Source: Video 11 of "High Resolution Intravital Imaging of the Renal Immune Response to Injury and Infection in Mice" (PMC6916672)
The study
The authors hold the exposed kidney of living, anaesthetised mice steady with a vacuum window and film immune cells in the superficial cortex by confocal microscopy, in unchallenged kidneys and after light injury or bacterial infection.

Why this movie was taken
It belongs to the infection part. Uropathogenic E. coli (UPEC) were microinfused into a single renal tubule of a CX3CR1+/CRE:Rosa-Tomato mouse. Magenta: UPEC (GFP). Cyan: neutrophils (injected anti-Ly6G antibody). Green: CX3CR1-positive cells (tdTomato), mainly resident mononuclear phagocytes. The infused fluid also held a far-red dextran tracer; the caption lists no colour for it. No vessel marker is listed. Single panel; 83 µm deep stacks, 20x objective, one every 5 min (35 stacks stated). The printed clock (h:min:s, upper right) runs from 0:00:00 to 2:15:00 in the usable frames; whether zero is the time of infusion is not stated. Scale bar 50 µm. An overlaid title is not data.

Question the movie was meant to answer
How do the bacterial signal, the neutrophils and the CX3CR1-positive cells each behave over time around the infused tubule, and do their signals overlap?

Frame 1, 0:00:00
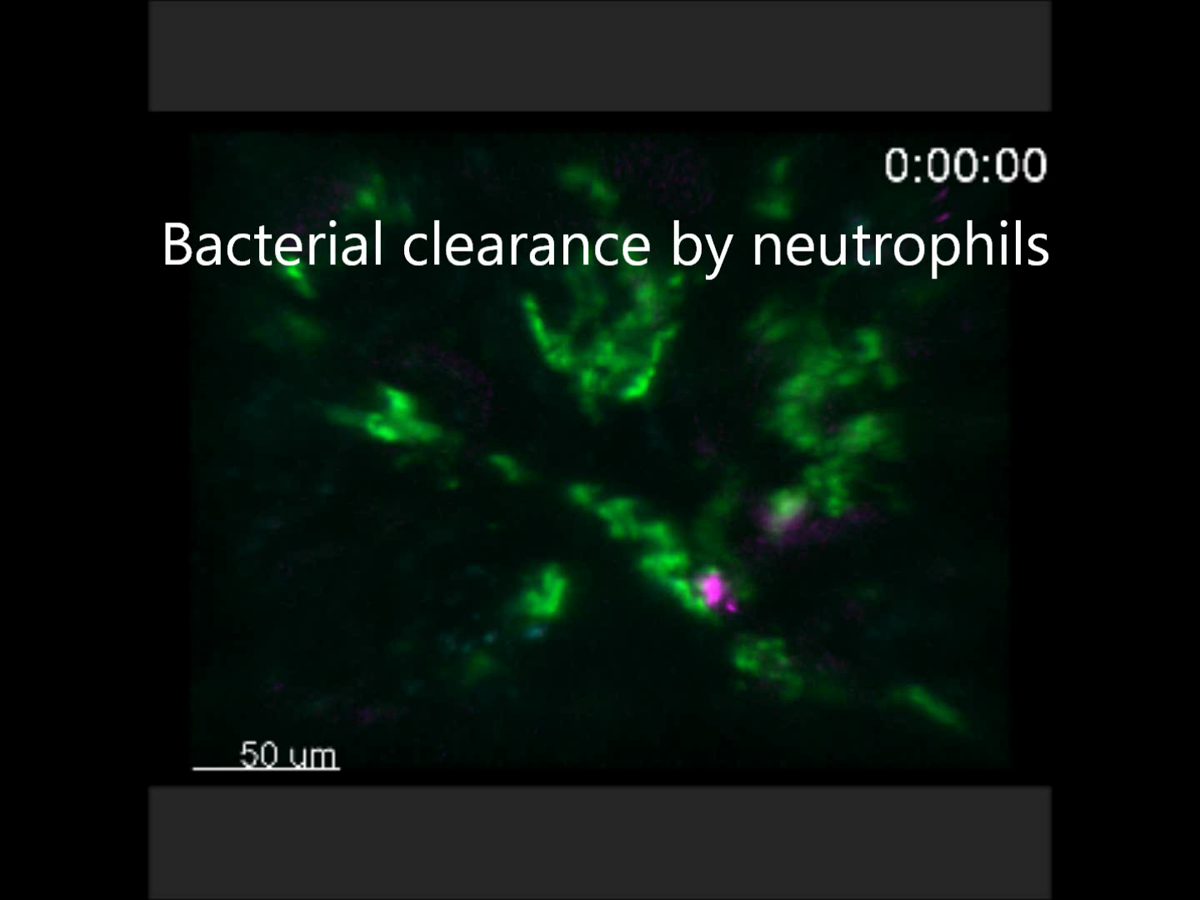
The superficial renal cortex is packed with tubules, separated by thin interstitium that carries capillaries and a network of resident mononuclear phagocytes. In other work these CX3CR1-positive cells sample their surroundings from fixed positions, whereas neutrophils circulate and enter tissue when bacterial products and epithelial or phagocyte alarm signals recruit them. Here UPEC were placed inside one tubule, so the epithelium initially lies between the bacteria and the interstitial phagocytes. The experiment asks which cells reach the bacteria, and whether bacterial signal falls as they do.

At clock zero the resident network is established and neutrophils are scarce. CX3CR1-positive cells form elongated, branched chains and arcs around dark spaces that are probably unlabelled tubules. The UPEC are concentrated in a compact focus roughly 10–15 µm across, large enough to hold many bacteria, at the end of one such chain. A weaker, more diffuse patch nearby mixes UPEC and CX3CR1 signal, but in what looks like a projection of a deep stack this could be superposition rather than uptake. Ly6G signal is faint everywhere: specks lie beside one isolated CX3CR1-positive cell, a dim patch shows far from the bacteria, and none is evident at the focus. The frame therefore probably precedes substantial neutrophil recruitment, although the time since infusion is unknown.

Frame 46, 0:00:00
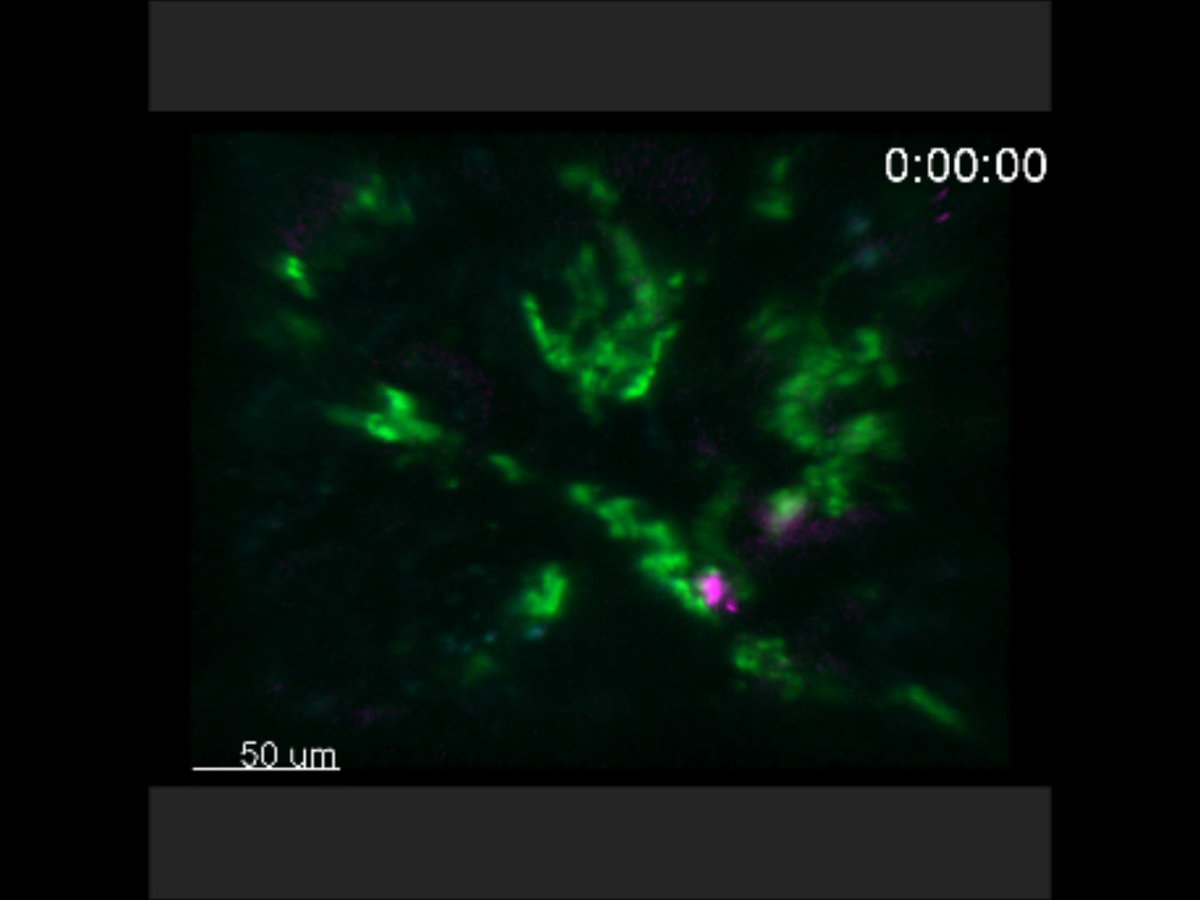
No biological time has passed: the clock still reads zero, and the bacterial focus, the mixed patch and the CX3CR1-positive network are unchanged. This is the same baseline with more of the tissue uncovered, so it says nothing yet about recruitment or clearance.

The far side of the cortex can now be read. Two faint Ly6G-positive patches, each close to neutrophil size, lie more than 100 µm from the dense UPEC focus. They are probably neutrophils, dim because they are deep or weakly labelled, and without a vessel marker they could be either in capillaries or in the interstitium. Two tiny signals in the UPEC channel lie some 30 µm from them and may be stray bacteria. Neutrophils are therefore sparse rather than absent at baseline, and none is evident at the main bacterial focus.

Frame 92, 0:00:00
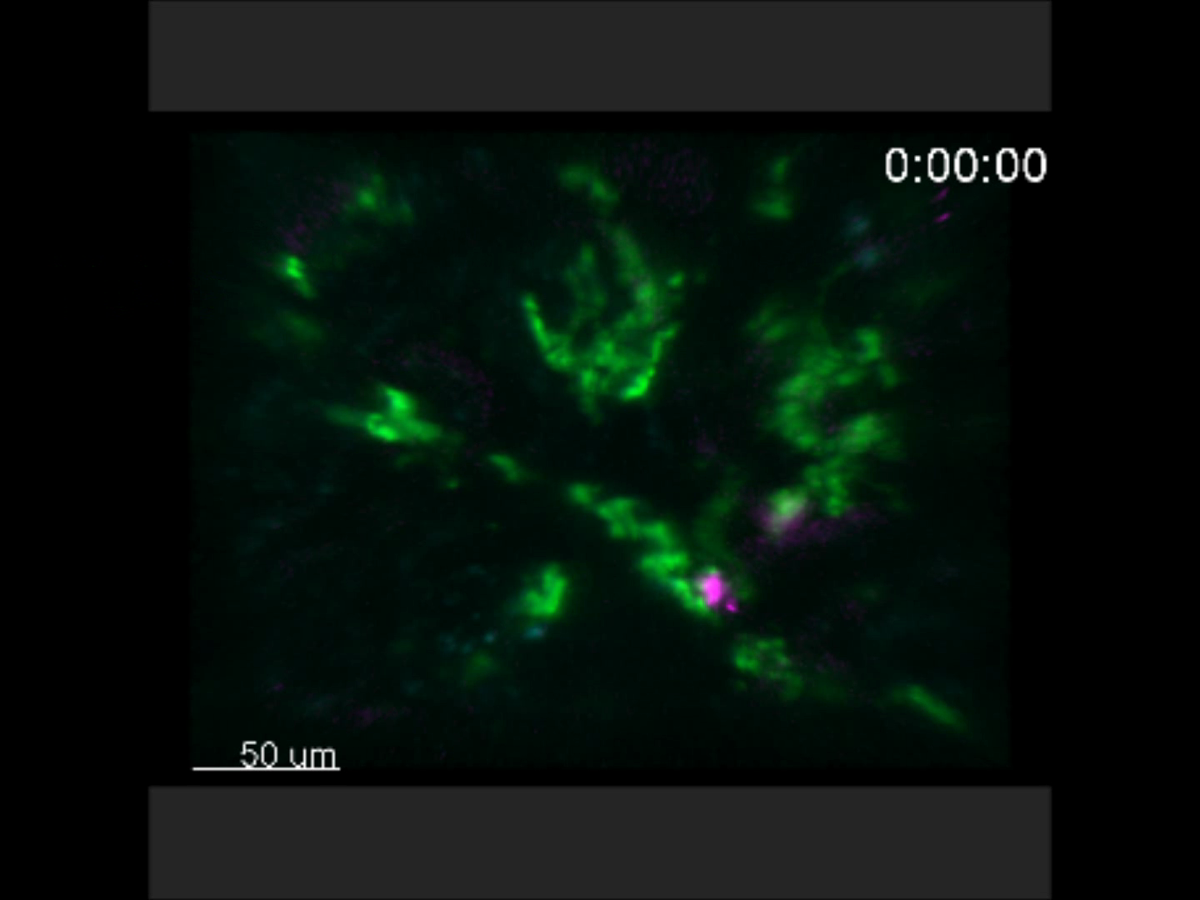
The tissue is still at its starting state. The clock reads zero and the UPEC focus, the CX3CR1-positive network and the sparse Ly6G signal are all unchanged, so this stillness is no evidence that the phagocytes are stationary or that neutrophils are failing to respond.

One feature of this baseline affects how bacterial loss should be judged later. Besides the dense focus, very faint, grainy signal in the UPEC channel forms arcs and patches in several places far from it, some curving around tubule-sized dark spaces. This is probably tubular epithelium fluorescing weakly by itself, as kidney tubules do in the GFP range in other work, though thinly spread bacteria cannot be excluded. The compact focus is therefore the most reliable measure of bacterial signal. The diffuse part of the mixed patch beside the right-hand CX3CR1-positive cluster may likewise include tubular background, which further weakens any reading of it as uptake.

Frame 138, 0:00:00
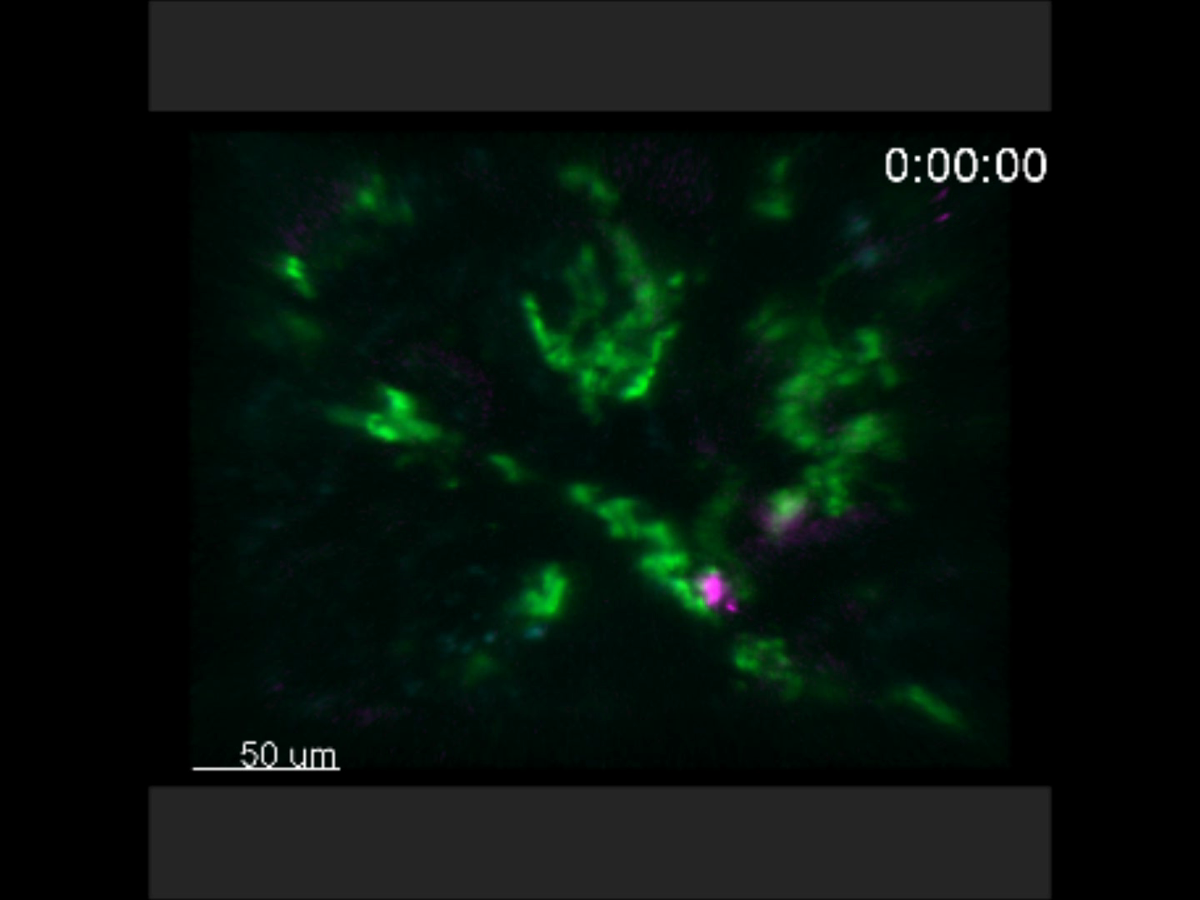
The tissue has not advanced: the clock still reads zero, and the bacteria, the CX3CR1-positive network and the sparse Ly6G signal are all unchanged. The authors' own label, shown briefly during this interval, points to the compact focus, which supports treating it as the infused UPEC. The label does not settle what the mixed patch nearby contains.

At this starting point the bacteria already lie right against a CX3CR1-positive chain. Where the two meet, the edge of the focus is pale because both signals are present, and a small satellite a few micrometres across, perhaps a few bacteria, sits on the opposite side. A phagocyte process may already be touching or holding bacteria there, but a phagocyte lying above or below a tubule still filled with bacteria would look the same. Overlap seen later therefore has to exceed this starting overlap before it suggests new uptake.

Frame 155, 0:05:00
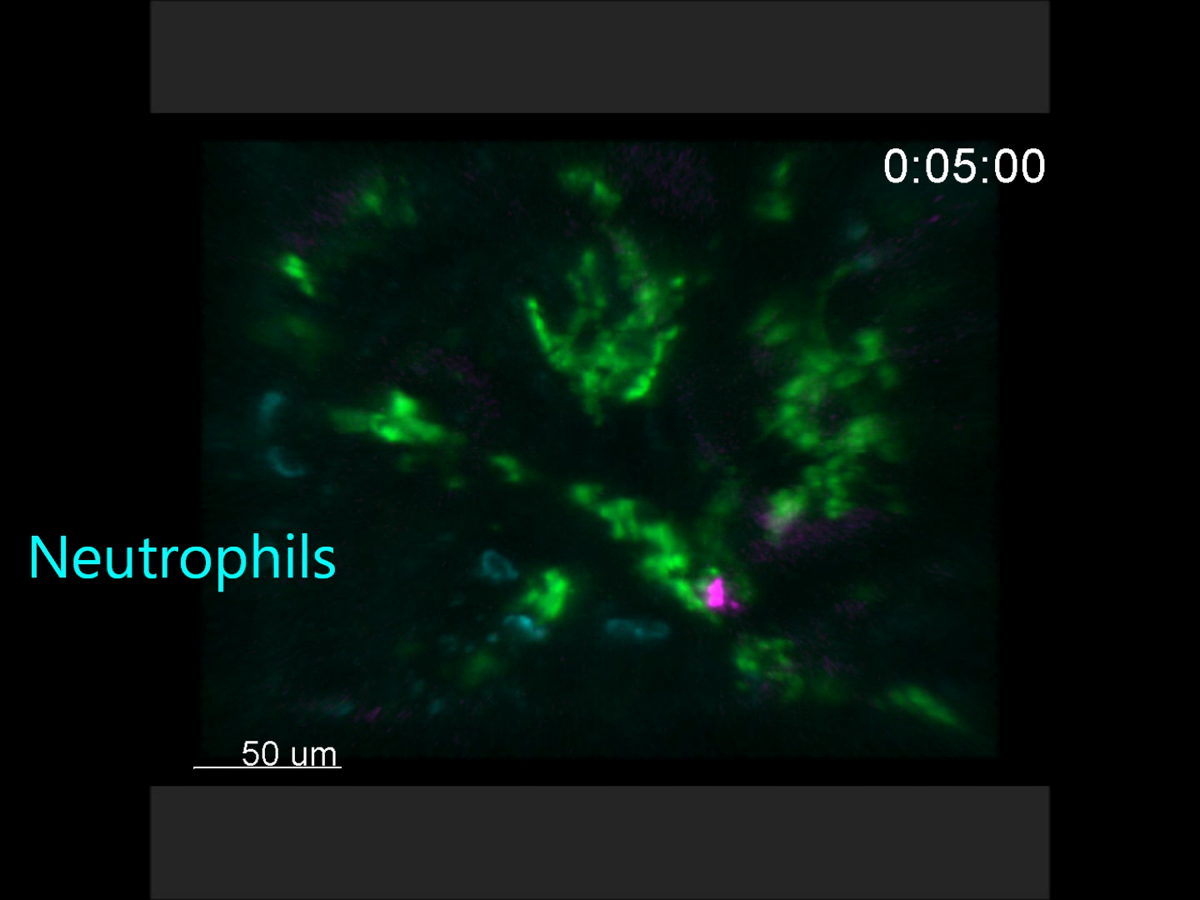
Neutrophils have begun to accumulate in this part of the cortex, within one five-minute step and before any visible change in the resident network. Several Ly6G-positive cells appear where there was little or no signal: two crescents far from the bacteria, a ring and a brighter cell beside the isolated CX3CR1-positive cell, and an elongated profile about 20 µm long, either one stretched cell or two end to end. Their bright rims fit antibody bound to the cell surface. Sudden arrival at scattered sites, with curved or stretched shapes, suggests blood-borne cells slowing in peritubular capillaries, probably as endothelium responds to infection or to the infusion injury. Recent antibody labelling of cells already present could also contribute.

None has reached the UPEC: the elongated profile stops roughly 20 µm short, and the crescents lie about 150 µm away, so homing is not yet shown. The bacterial focus and its overlap with CX3CR1 signal are essentially unchanged, giving no evidence of clearance or new uptake.

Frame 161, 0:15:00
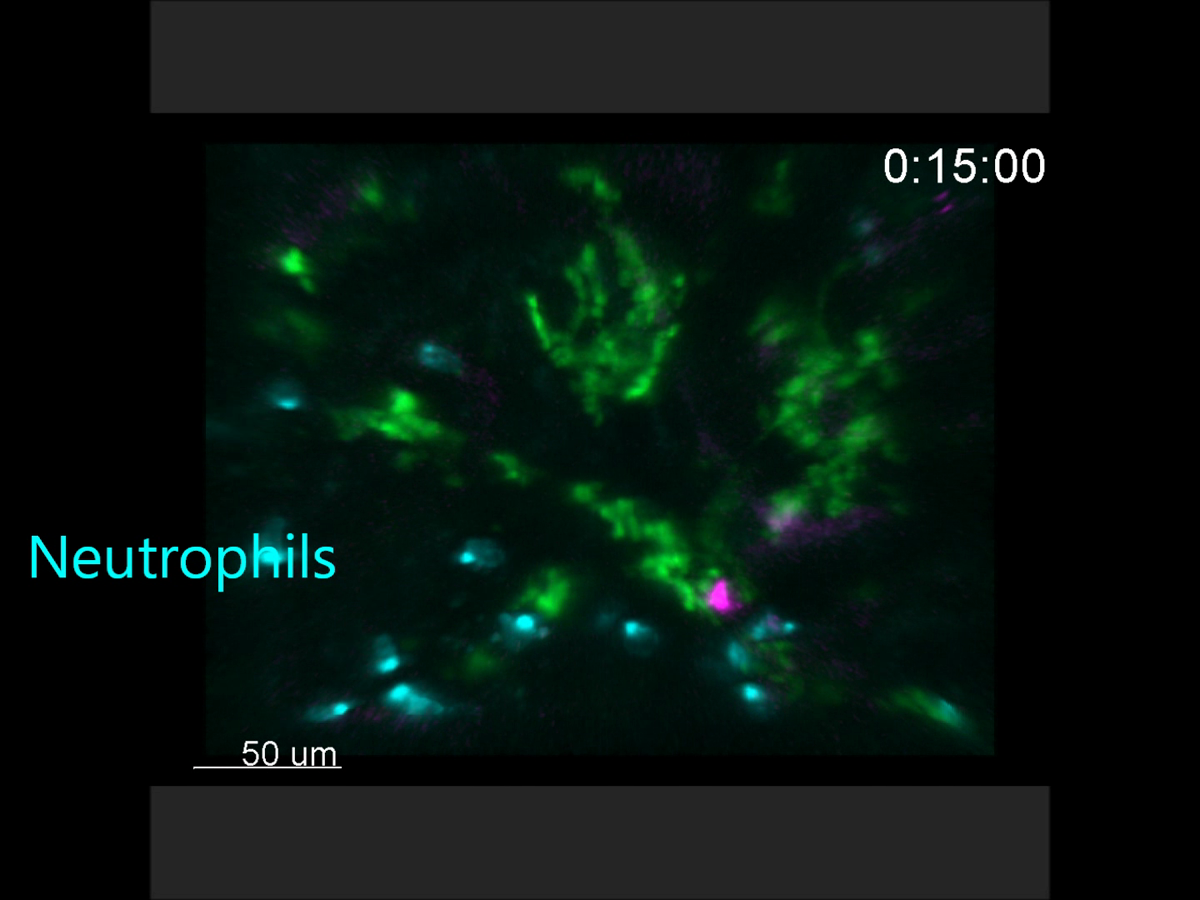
Neutrophils are now being recruited in strength, from about five to a dozen or more visible Ly6G-positive cells in ten minutes. They are scattered widely, but about a third of the Ly6G-positive area lies within 50 µm of the UPEC, a zone that is about a sixth of the field, so accumulation is becoming biased toward the infection. Many arrivals and departures fall between five-minute stacks: the elongated profile is gone at 10 minutes, and a separate cell lies near its site at 15.

A neutrophil may already be carrying bacteria. About 20 µm beyond the focus, a weak UPEC signal a few micrometres across lies within a Ly6G-positive group, between bright Ly6G spots, where none was distinct five minutes earlier. Early uptake or carriage would explain it; a cell overlying stray bacteria could look the same. The main focus persists at its starting size, without Ly6G overlap.

The label also changes from thin rims to a bright spot at one end of a dimmer body. In other work, antibody-bound surface molecules are swept to the rear of polarised neutrophils, so these cells are probably activated and crawling; internalised antibody is an alternative. Two persistent cells near the isolated CX3CR1-positive cell brightened while moving little, so continued labelling probably inflates the apparent influx. The resident network holds its positions.

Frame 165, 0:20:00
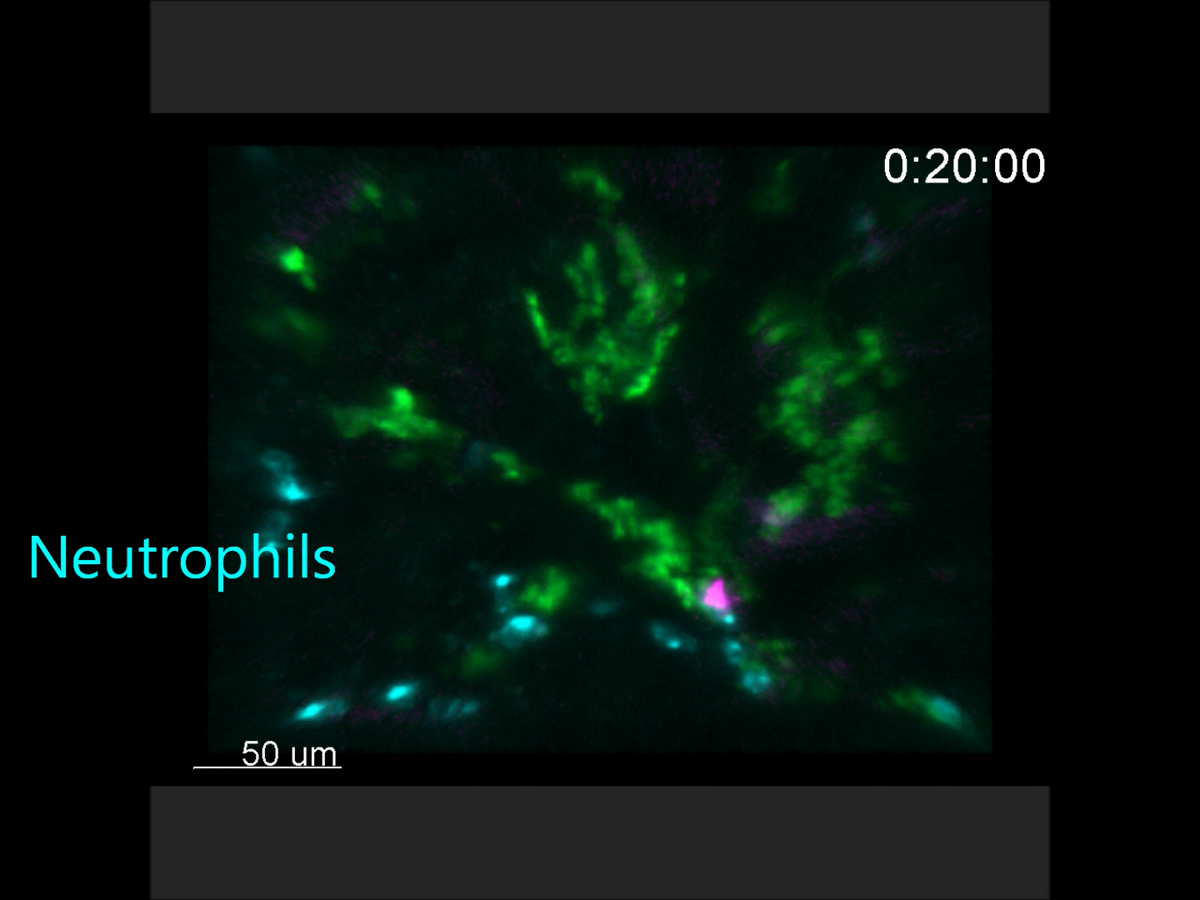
Neutrophils have now reached the edge of the infection. A small, bright Ly6G-positive spot touches the UPEC focus on the side away from the CX3CR1-positive chain, and more Ly6G signal trails some 20 µm behind it. This could be one stretched cell or two or three in file along the same capillary or interstitial seam. A neighbouring cell, if it is the same one as at 15 minutes, has shifted about 10 µm toward the bacteria. Contact in projection does not show that a neutrophil has crossed into the tubule or engulfed bacteria, and the focus is not clearly smaller.

The total is still about a dozen, although several cells have appeared, vanished or moved, so this interval shows redistribution more than net influx. Where cells can be tentatively matched, the dim body often led and the bright spot trailed, which modestly supports the spot being the rear of a crawling cell.

The resident network remains in place and gains no clear overlap with the UPEC.

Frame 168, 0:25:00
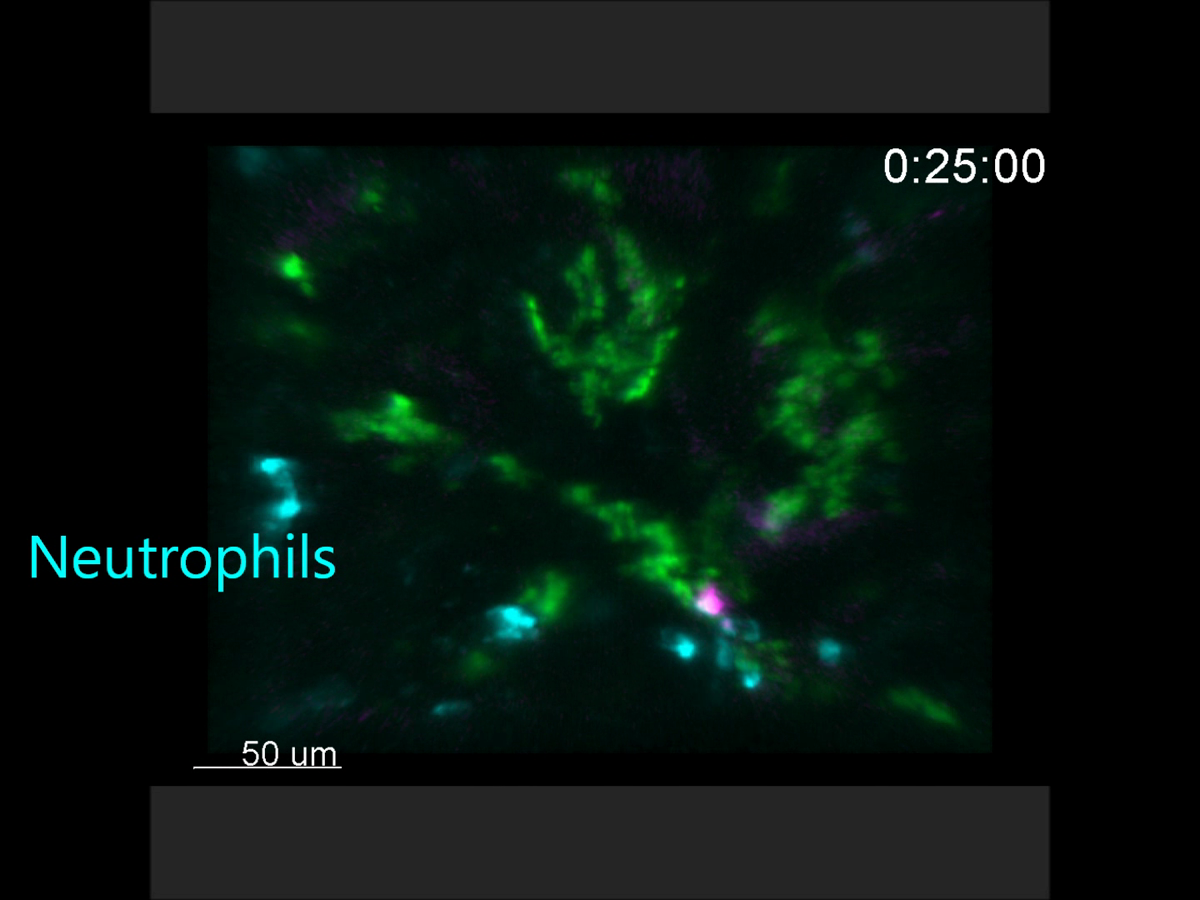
Neutrophils are gathering around the infection, while those at distant sites turn over. The Ly6G-positive area within 50 µm of the UPEC has risen from about 30% to a little over 40% of the visible total. Two bright cells along one tissue edge are gone or reduced to a dim trace, and the Ly6G signal over the outlying CX3CR1-positive cell has vanished, yet at another edge a bright pair now stands where one bright and one dim cell were. Leaving within five minutes fits transient capillary arrest, though these cells could also have crawled out of the stack. Near the UPEC, one cell has probably moved about 6 µm closer and brightened, another has appeared roughly 45 µm away, and the loose group beyond the focus persists, now with a dim, rimmed profile nearest the bacteria. Retention near the bacteria may therefore matter as much as new arrival.

The bright Ly6G spot that touched the focus has given way to a small tail in which UPEC and Ly6G signals overlap, beside that profile. This is the second place where a neutrophil may hold or be pulling away bacteria, but the baseline satellite lay on this side too, so superposition remains possible. The lower half of the focus has also paled where Ly6G approaches it and the CX3CR1-positive chain ends, so which cell contributes cannot be separated. Its area is unchanged, so there is no clearance yet. The resident network stays put.

